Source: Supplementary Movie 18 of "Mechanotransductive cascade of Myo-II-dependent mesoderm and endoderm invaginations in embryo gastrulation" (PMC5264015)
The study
The authors ask whether mechanical strain in the early Drosophila embryo affects myosin-II and tissue shape changes. They deform tissues in living embryos, using magnetic liposomes with micro-magnets or a needle, and compare normal embryos with embryos in which patterning or signalling genes are mutated or knocked down by RNAi.

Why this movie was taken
It is the wild-type reference for gastrulation, to be compared with a matching movie of an embryo injected with RNAi against bicoid, nanos and torso. It is a single grey-scale view in transmitted light; there is no fluorescent marker, so grey levels show only how much light passes through. The image has been rotated, leaving black corners, and part of the embryo lies outside the left edge. The stated duration is 8910 s (about 2.5 h) over 210 frames; the exact frame interval is not given. No clock or scale bar is visible in the frames seen, and the embryo's orientation is not labelled.

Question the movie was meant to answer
How does the shape of an unperturbed embryo change during gastrulation, where, and when?

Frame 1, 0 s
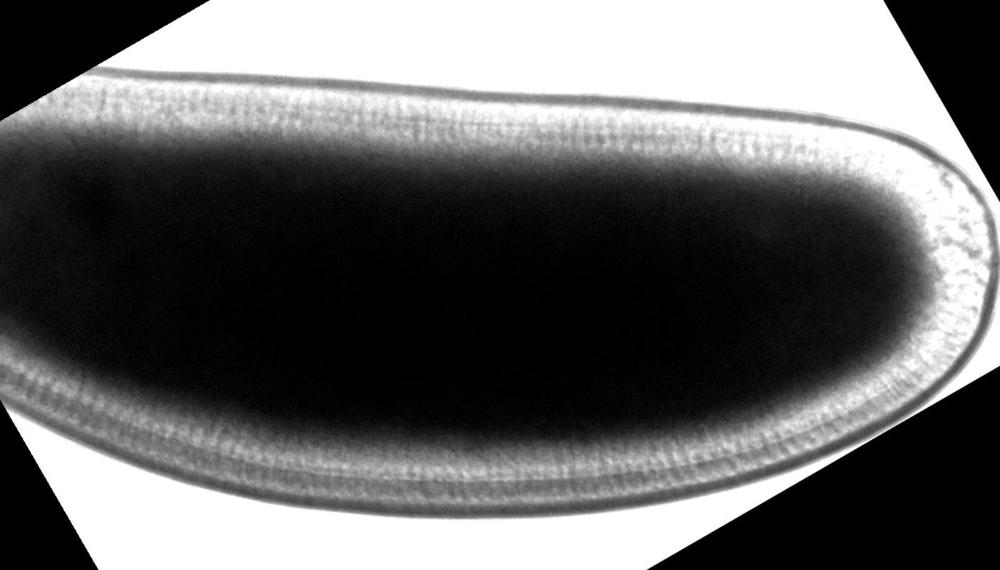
This is a wild-type Drosophila embryo just before gastrulation. It is a single sheet of cells forming around opaque yolk, all enclosed by the vitelline membrane and, if it was not removed, the chorion. After the rapid syncytial divisions, several thousand nuclei lie at the cortex and membrane grows inward between them, making tall columnar cells. In other work, Twist and Snail then drive apical myosin-II contraction that folds in the ventral mesoderm. Terminal Torso signalling does the same for the posterior midgut, and anterior–posterior patterning directs germband extension. The study asks whether strain from such movements itself activates myosin. This unperturbed embryo shows the normal sequence, for comparison with one lacking bicoid, nanos and torso inputs.

The embryo is still cellularizing. The clear cortical layer is radially striated, as expected of aligned nuclei and new lateral membranes, and a fine line parallel to the surface, clearest along the convex side, is probably the advancing furrow front. No furrow or fold is visible, and the yolk boundary is smooth. The convex side is probably ventral and the flatter one dorsal. The visible pole is probably posterior, since its coarse, granular texture could include pole cells, but no discrete cluster is resolved there, so later movements must settle the orientation.

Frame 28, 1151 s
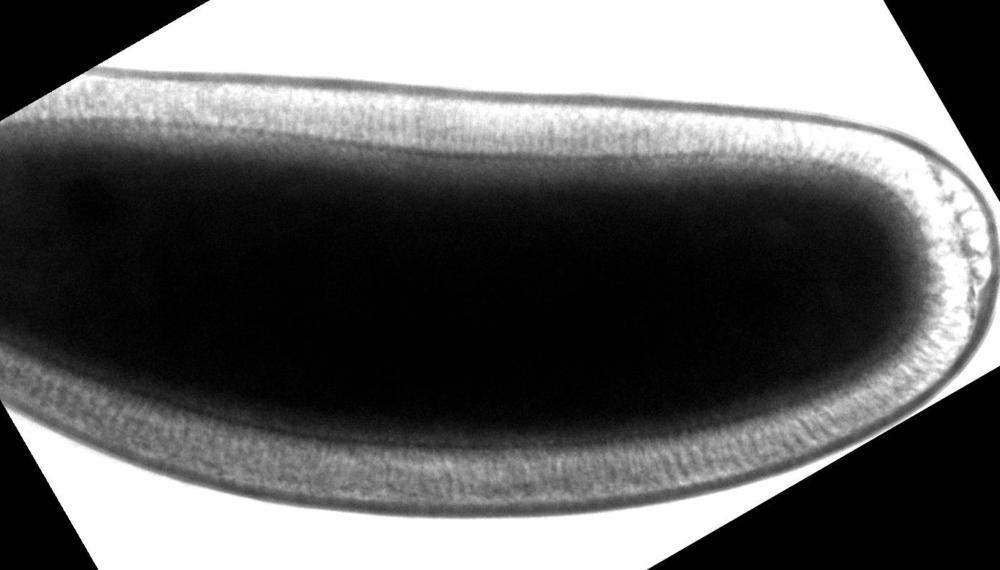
The embryo is still cellularizing: the furrow front has moved steadily inward, deepening about 2.5-fold on both flanks, and has just reached the edge of the opaque yolk. It has not stopped there, so the cell bases are probably still open to the yolk. Behind it, radial striations span most of the clear cortex, as expected of columnar cells gaining lateral membrane. In other work, membrane delivery by exocytosis and unfolding of surface reserves feeds this growth, while actomyosin at the front later constricts the cell bases. Neither process is visible here.

The front started at nearly equal depth on the two flanks and is now at most slightly deeper on the convex side. Ventral cells are known to lead, so this fits the ventral assignment but supports it only weakly. At the visible pole, round, separately outlined cells have become distinct beneath the vitelline membrane. They are very probably pole cells, making this end posterior and resolving the earlier doubt.

From about 850 s a thin fluid gap opens just ventral to these cells, and the epithelium there looks slightly flattened, perhaps the first sign of posterior midgut formation. The pole cells have not clearly moved dorsally. No ventral furrow or other fold is visible, though this side view could hide a shallow midline groove.

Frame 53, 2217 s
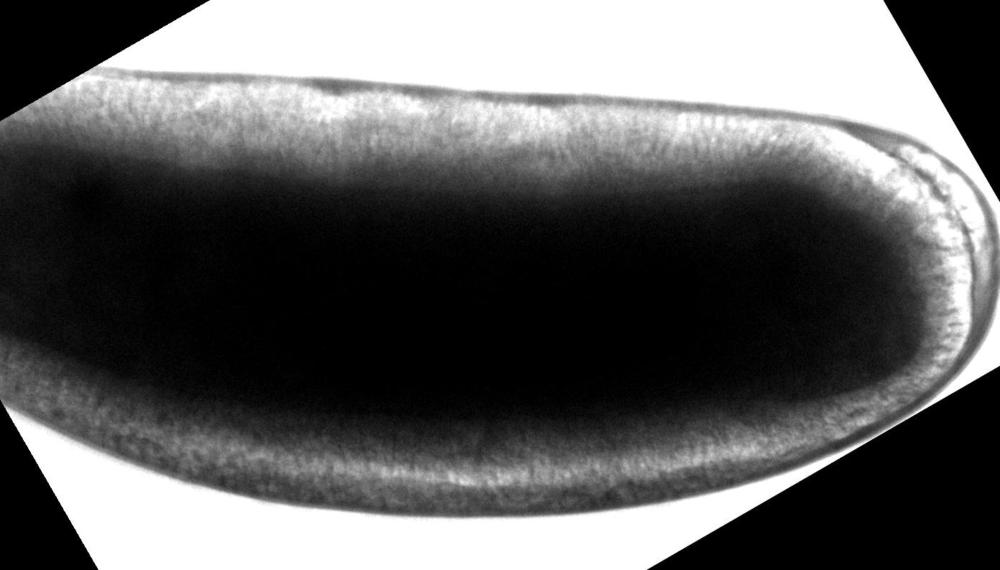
The embryo crosses from cellularization into gastrulation, with the ventral side ahead. The ventral furrow front pulls ahead of the dorsal one, reaching about four times its starting depth by roughly 1800 s before it blurs. The dorsal front is still descending at about 2150 s, which is why the dorsal clear layer keeps deepening. Gastrulation therefore begins at the ventral and posterior sides before dorsal cells have finished lengthening.

The epithelium beneath the pole cells flattens into a plate, then tilts dorsally, carrying the pole cells from the tip onto the dorsal-posterior shoulder. The shift is gradual at first and most obvious after about 2050 s, and the fluid gap ventral to the pole cells widens. This confirms the earlier hint of flattening and fixes the convex side as ventral. In other work, Fog signalling downstream of Torso drives apical myosin-II contraction here; myosin is not visible in this movie.

Ventrally, from about 1900 s, the single striated layer gives way to a darker outer band, a bright line and a diffuse inner zone. This probably reflects mesoderm invaginating along the midline, although the furrow itself is not resolved. A faint oblique streak in the anterior dorsal epithelium from about 1700 s may be the cephalic furrow starting, and shallow dips behind it may be incipient transverse folds. Ventral ectoderm does not yet flow backward, so germband extension has not begun.

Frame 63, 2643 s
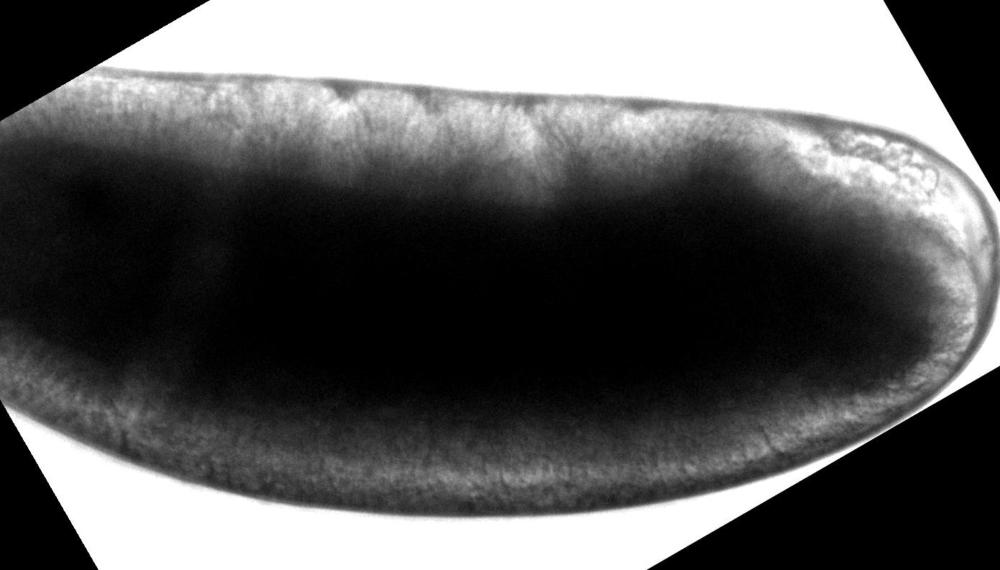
Germband extension begins as the posterior midgut primordium rotates onto the dorsal side and starts to cup. Ventral ectoderm, still until about 2220 s, now flows toward the posterior pole, faster near the pole than further forward, while posterior dorsal tissue flows toward the head. That gradient stretches the germband along its length. The plate tilts steadily until about 2558 s, then changes faster: by 2643 s it faces mostly dorsally, and the round pole cells lie in a shallow depression while the yolk beneath narrows into a wedge. Epithelium from the ventral side now occupies the tip, as expected if the germband pushes round it, though midgut contraction could also pull it there.

The earlier surface dips are indeed transverse folds. Dorsal cells fan around notches that deepen, and at the most posterior prominent one the clear layer bulges into the yolk. In other work, dorsal folds start with a basal shift of adherens junctions rather than increased apical myosin. From about 2350 s, a faint oblique band crosses the anterior yolk, probably the cephalic furrow.

Ventrally, the bright line fades and the clear layers blend, consistent with internalized mesoderm losing its ordered arrangement, though its cells are unresolved.

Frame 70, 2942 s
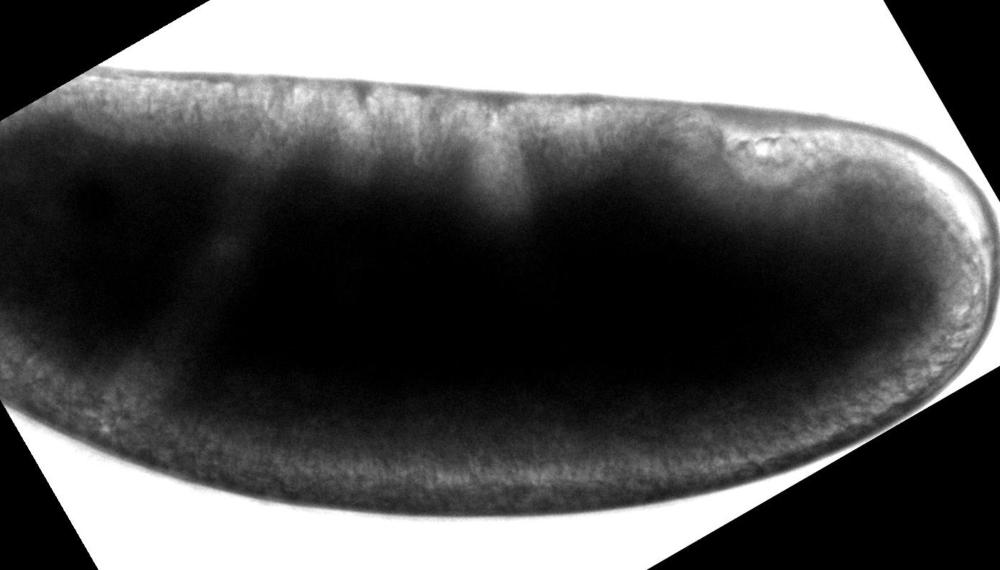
Germband extension is now fast, and the posterior midgut cup is travelling forward along the dorsal side as it deepens. Ventral ectoderm streams toward the pole about twice as fast as just before, and epithelium sweeps round the pole behind the cup while yolk fills out this shoulder. The pole cells advance steadily; their rear edge gains on the front, and after about 2856 s the cluster sinks and partly disappears behind a steep anterior lip. The cup is therefore probably enclosing them, not just carrying them. In other work, germband cell intercalation pushes while endoderm invagination pulls the germband (PMC4636290); tissue motion alone cannot separate these contributions.

Dorsally, the prominent posterior fold deepens into a narrow wedge in the yolk and shifts forward, while the notch ahead, and the dorsal head tissue in front of it, move back. Dorsal tissue is therefore being shortened from both ends, between the advancing midgut and the head. The cephalic furrow is now convincing, its oblique band spanning the flank and meeting the ventral surface at a small irregular notch. The ventral layer thins slightly, as expected if internalized mesoderm spreads or germband cells leave dorsally.

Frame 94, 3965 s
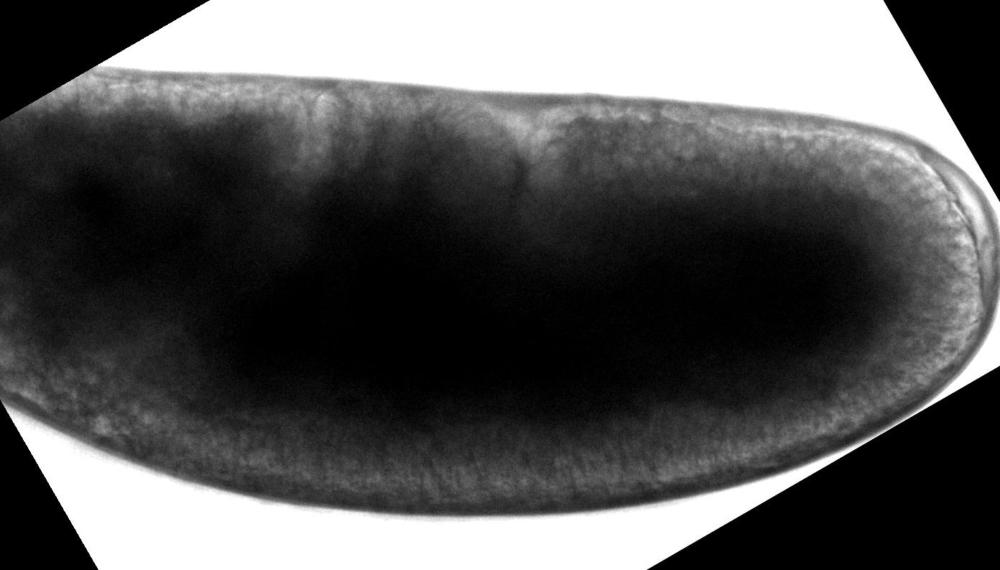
The germband is extending at its fastest, and the posterior midgut cup has become a deep pocket carried along the dorsal side to about mid-embryo. The pole cells sink first: a few remain on the cup floor at 3283 s, but none is distinct by 3624 s, so they have very probably been internalized. The mouth meanwhile narrows from a broad basin to a V, then to a tight cleft with a dark line leading inward. It advances throughout, with thick germband epithelium following round the pole onto the dorsal side.

Dorsal tissue ahead is compressed from both ends. As the midgut advances, the dorsal end of the cephalic furrow and the head tissue in front of it slide backward by about a sixth of the embryo's depth. The transverse folds crowd into the shrinking space between, and the prominent posterior one becomes shallower and merges into this region. The folds are therefore probably transient reserves of tissue, although thinning amnioserosa could also accommodate the advance. The cephalic furrow is sharpest around 3283 s, then blurs on the flank, perhaps as it starts to unfold.

The dorsal germband turns coarsely granular, possibly because cells round up for postblastoderm mitoses, but no divisions are resolved. Fluid opens at the pole.

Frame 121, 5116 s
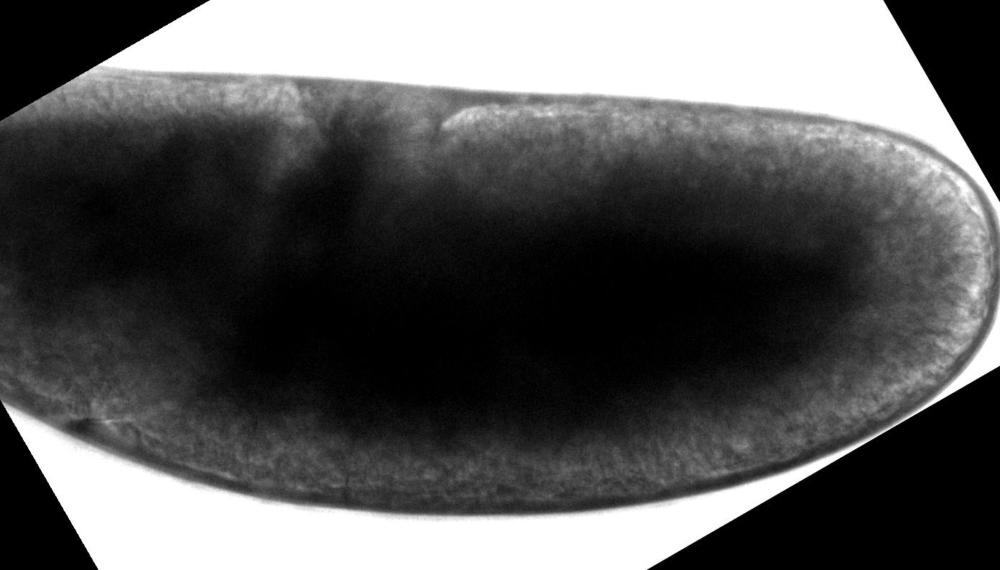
Germband extension continues but slows, as expected on passing from its fast to its slow phase: after about 4300 s, surface cells on the dorsal germband move at roughly half their earlier speed, and backward flow of the ventral ectoderm falls too. The midgut mouth moves furthest toward the head before about 4350 s, then in smaller steps. Its posterior lip becomes a blunt, rounded germband front, while the cleft line turns oblique and fades by about 5000 s, so the pocket is probably closing or leaving the visible plane. The clear tissue behind this front thickens into the yolk, probably as germband and internalized midgut accumulate there. The fluid gap at the pole closes by about 4350 s.

Ahead of the germband, the crowded folds smooth out and dark yolk reaches close to the surface. This favours dorsal tissue thinning into amnioserosa, though its flattened cells are unresolved. The rear edge of the dorsal head stops moving back and begins to shift forward again.

Ventrally, striations give way to granular texture and a fine line beneath the surface, perhaps reflecting mitoses or separation of ectoderm from mesoderm. A notch deepens on the ventral head. It formed at the ventral foot of the cephalic furrow, so it most likely derives from that furrow rather than from the anterior midgut or stomodeum.

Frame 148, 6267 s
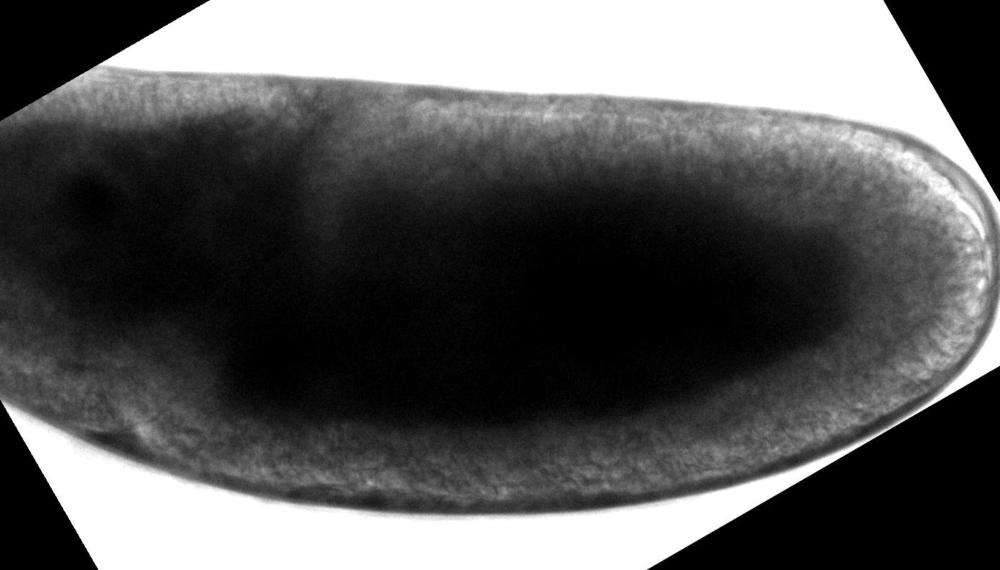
The germband is in its slow phase but still extending: its dorsal surface cells flow toward the head, decelerating, and cover about a quarter of the embryo's depth in this interval, while ventral ectoderm keeps flowing back toward the pole. The blunt front itself gains only about a third as much, so tissue is probably compacting behind it or passing over its lip. A pale band ahead of and below the front shifts forward about twice as far as the front, though less than the surface cells, curves deeper into the yolk and narrows the dark strip behind the head. It continues the clear layer that lined the head-facing side of the midgut cup, so it is probably the anterior wall of that pocket, and its earlier disappearance need not mean that it closed. Folded amnioserosa could look similar.

Behind the front, the previously thickened dorsal layer thins and becomes more even, with a crisper yolk margin and visible striations. Germband and mesoderm are probably spreading into orderly layers, as slow intercalation and mesoderm migration would predict.

Pale tissue above the ventral head notch now meets the yolk at a steep edge, which could be internalized head mesoderm or anterior midgut; neither is proven. The ventral and posterior surfaces become scalloped and a narrow polar gap reopens, perhaps through cell rounding; no segmental grooves are convincing.

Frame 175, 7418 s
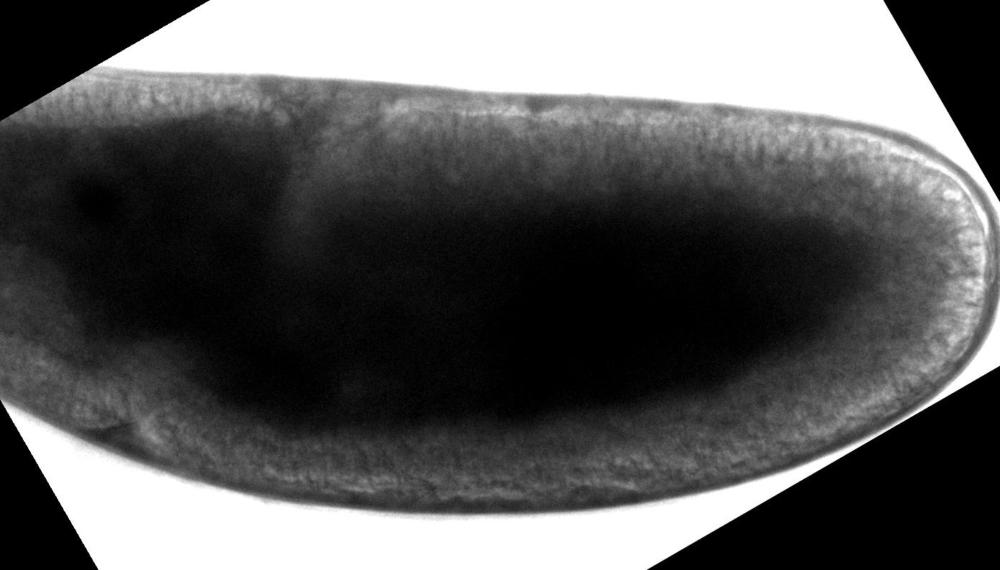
The germband is probably nearing full extension: its surface flow dies away, its front gains little ground, and its cells settle into a more orderly epithelium. The pale band beneath the front creeps slightly toward the head and curves further into the yolk, which still fits the anterior wall of the posterior midgut pocket.

At the pole, surface cells first bulge as rounded profiles, most clearly around 6480–6651 s. They then form a smoother, radially striated row, and striations sharpen along the dorsal germband too. This fits cells rounding for postblastoderm mitoses and then re-elongating, although no division is resolved. The grey layer inside this row is probably mesoderm, and yolk reaches slightly closer to the pole as that tissue thins or spreads. A shallow dorsal dip after about 7034 s is too isolated to call a segmental groove.

In the ventral head, a pale lobe ahead of the notch enlarges into the yolk, plausibly anterior midgut or head mesoderm. The notch itself persists. Just behind the head, a faint pale patch rises from the ventral yolk margin from about 6500 s and gradually brightens as it separates from it; it could be yolk-poor cytoplasm or internalized tissue.

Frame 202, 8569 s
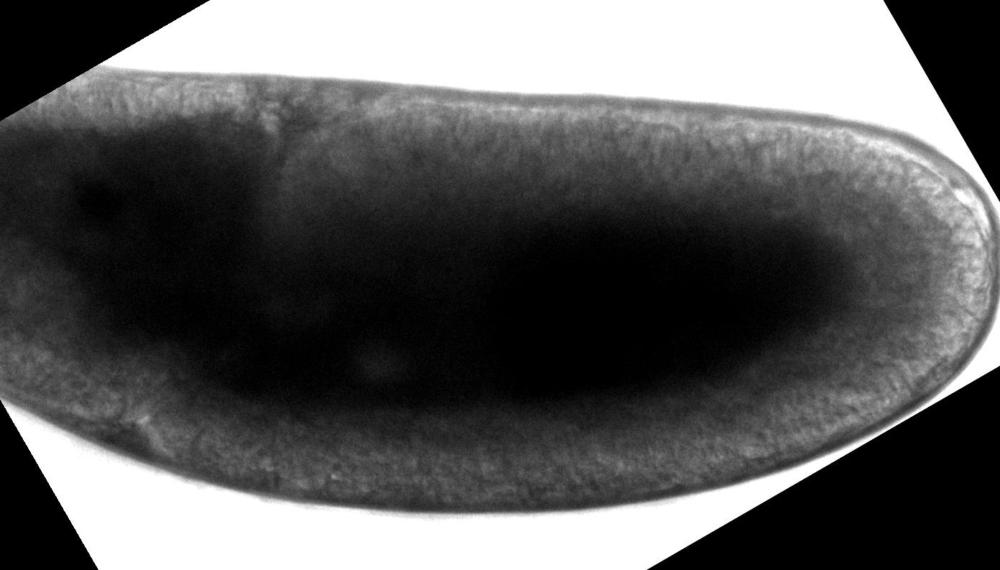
The embryo has reached full germband extension, with change now mostly internal. The dorsal germband stops flowing toward the head at about 7700 s, and the cells just behind its front then drift very slightly back, by only about 2–3% of the embryo's depth. Ventral flow has also stopped. This looks like relaxation after the driving movements end, and is far too small to call retraction. The pale band beneath the front creeps a little further forward and blurs, and the yolk behind it becomes less opaque. This is what a posterior midgut pocket filling part of the yolk space would produce, although its walls and pole cells are unresolved. The pale patch in the anterior-ventral yolk, now distinct, shifts slightly deeper and away from the head. It could be the pocket's deep end or yolk-poor cytoplasm.

At the pole, yolk keeps approaching the ectoderm until about 7900 s, then withdraws as the grey inner layer thickens. The earlier thinning there was therefore not a lasting trend; mesoderm may be dividing or rearranging. Ventrally, the fine subsurface line fades and the ectoderm looks more uniform, while the head notch becomes shallower. A fluid pocket enlarges at the dorsal-posterior shoulder after about 8185 s, beside faint surface undulations, but no regular segmental grooves are visible.

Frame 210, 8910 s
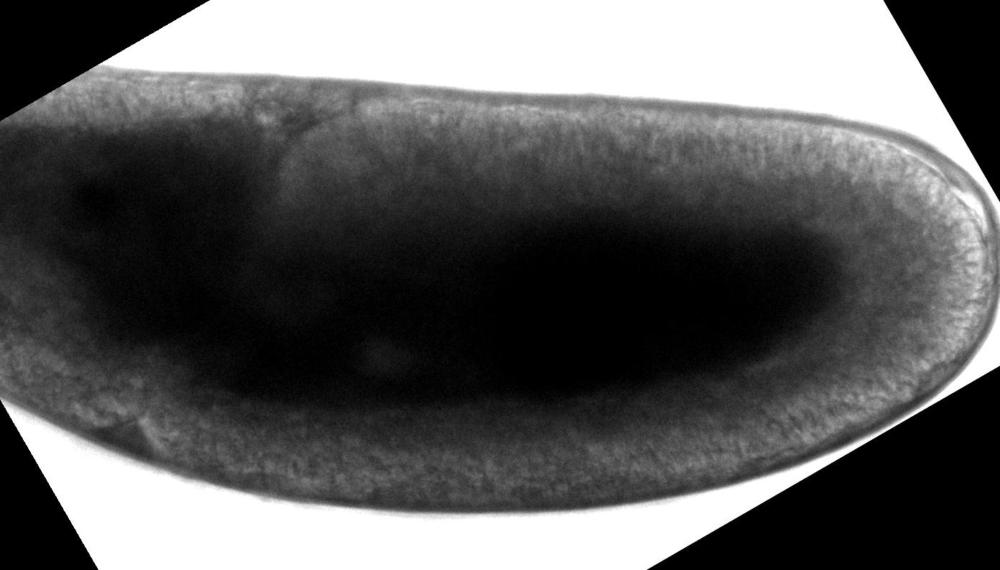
The embryo holds at full germband extension, and the movie ends before retraction. The germband's rounded leading edge becomes crisper, bounded by a dark cleft from the thin tissue behind the head. Its upper part lies very slightly further back, but the surface cells behind it and the pole show no matching movement, so this could be relaxation or a change of visible plane.

The ectoderm keeps its striated, columnar look over a broad grey inner layer, probably mesoderm. From about 8739 s, a faint pale streak marks the posterior-ventral yolk margin, perhaps where mesoderm is separating from the yolk. The deep pale patch persists unchanged, so it is a stable structure, but its link to the midgut pocket remains unproven.

The ventral head notch reopens into a sharp, fluid-filled triangle, so its earlier shallowing was temporary. Having begun at the foot of the cephalic furrow, it is probably a lasting groove from that furrow or an early head segment boundary at the same place. At the dorsal-posterior shoulder, the fluid pocket persists and a thin-walled loop appears within it, perhaps a bleb or lifted membrane. No regular segmental grooves form.

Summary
The embryo turns a single epithelial sheet into a folded, elongating body by combining local invagination with tissue flow around yolk, inside a rigid vitelline membrane. The cellularization front deepens about 2.5-fold by 1150 s and reaches its full depth ventrally by about 1800 s, but dorsally only at about 2150 s. By then ventral layering suggests mesoderm invagination, and the posterior midgut plate is tilting dorsally with the pole cells. Ventral ectoderm starts to flow toward the pole at about 2250 s, marking the onset of germband extension. By 2643 s the plate cups, dorsal transverse folds deepen and the cephalic furrow crosses the flank. The pole cells disappear into the midgut pocket by 3624 s, and its mouth reaches about mid-embryo by 3965 s. Surface flow roughly halves at about 4300 s, then declines steadily and stops at about 7700 s. A very slight backward drift follows, without retraction. In other work, Fog-driven apical myosin contraction folds the midgut and cell intercalation extends the germband; neither myosin nor intercalation is resolved here.

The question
The movie answers this for the posterior, dorsal and lateral outline. The cortex is smooth at 0 s; the midgut plate is dorsal and transverse folds are present at 2643 s; the cleft has travelled forward by 3965 s; the germband front lies close behind the head at 7418 and 8910 s. Movement is fastest between about 2560 and 4350 s. While the midgut advances, dorsal head tissue moves back toward it until about 4000 s, then drifts forward again. Ventral furrow formation is only inferred from layering, because this side view does not resolve the midline. The anterior tip is outside the field. In the matching movie of the bicoid, nanos and torso RNAi embryo, cortical cells form, but no midgut cup, transverse fold or dorsal germband appears over the same duration. That comparison supports a need for patterning, but cannot show whether strain affects myosin.

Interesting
1. The dorsal folds form before the midgut arrives, crowd as midgut and head converge on them, then smooth out. They may store tissue, or buckle passively before amnioserosa thins. Their disappearance is well supported, the role is a guess. In other work, the cephalic furrow absorbs compression between head and trunk (PMC12527948), and a similar role has been suggested for dorsal folds (PMC12527943). Membrane imaging with tissue-area tracking, and laser ablation between folds and midgut, would test it.

2. Between about 5100 and 6300 s, germband surface cells move about three times as far as the front they are approaching, and the pale band beneath it moves about twice as far as the front. Tissue may be compacting behind the front, or passing over its lip into the midgut pocket. The speeds are clear; the band's identity as the pocket wall has moderate confidence, since folded amnioserosa could look similar. Light-sheet imaging with midgut and pole-cell markers would decide.

3. Fluid gaps at the pole come and go: one opens ventral to the pole cells from about 850 s and closes by about 2600 s, as ventral epithelium fills the tip. A dorsal-posterior one accompanies midgut movement and closes by about 4350 s, and narrower ones reopen later. They might reflect changing tension, shifting perivitelline fluid, or adhesion to the vitelline membrane. In other work, midgut folding involves integrin-mediated adhesion to that membrane (reviewed in PMC6794076). Comparing gap timing in embryos lacking the integrin Scab, with dye in the perivitelline space, would test this.

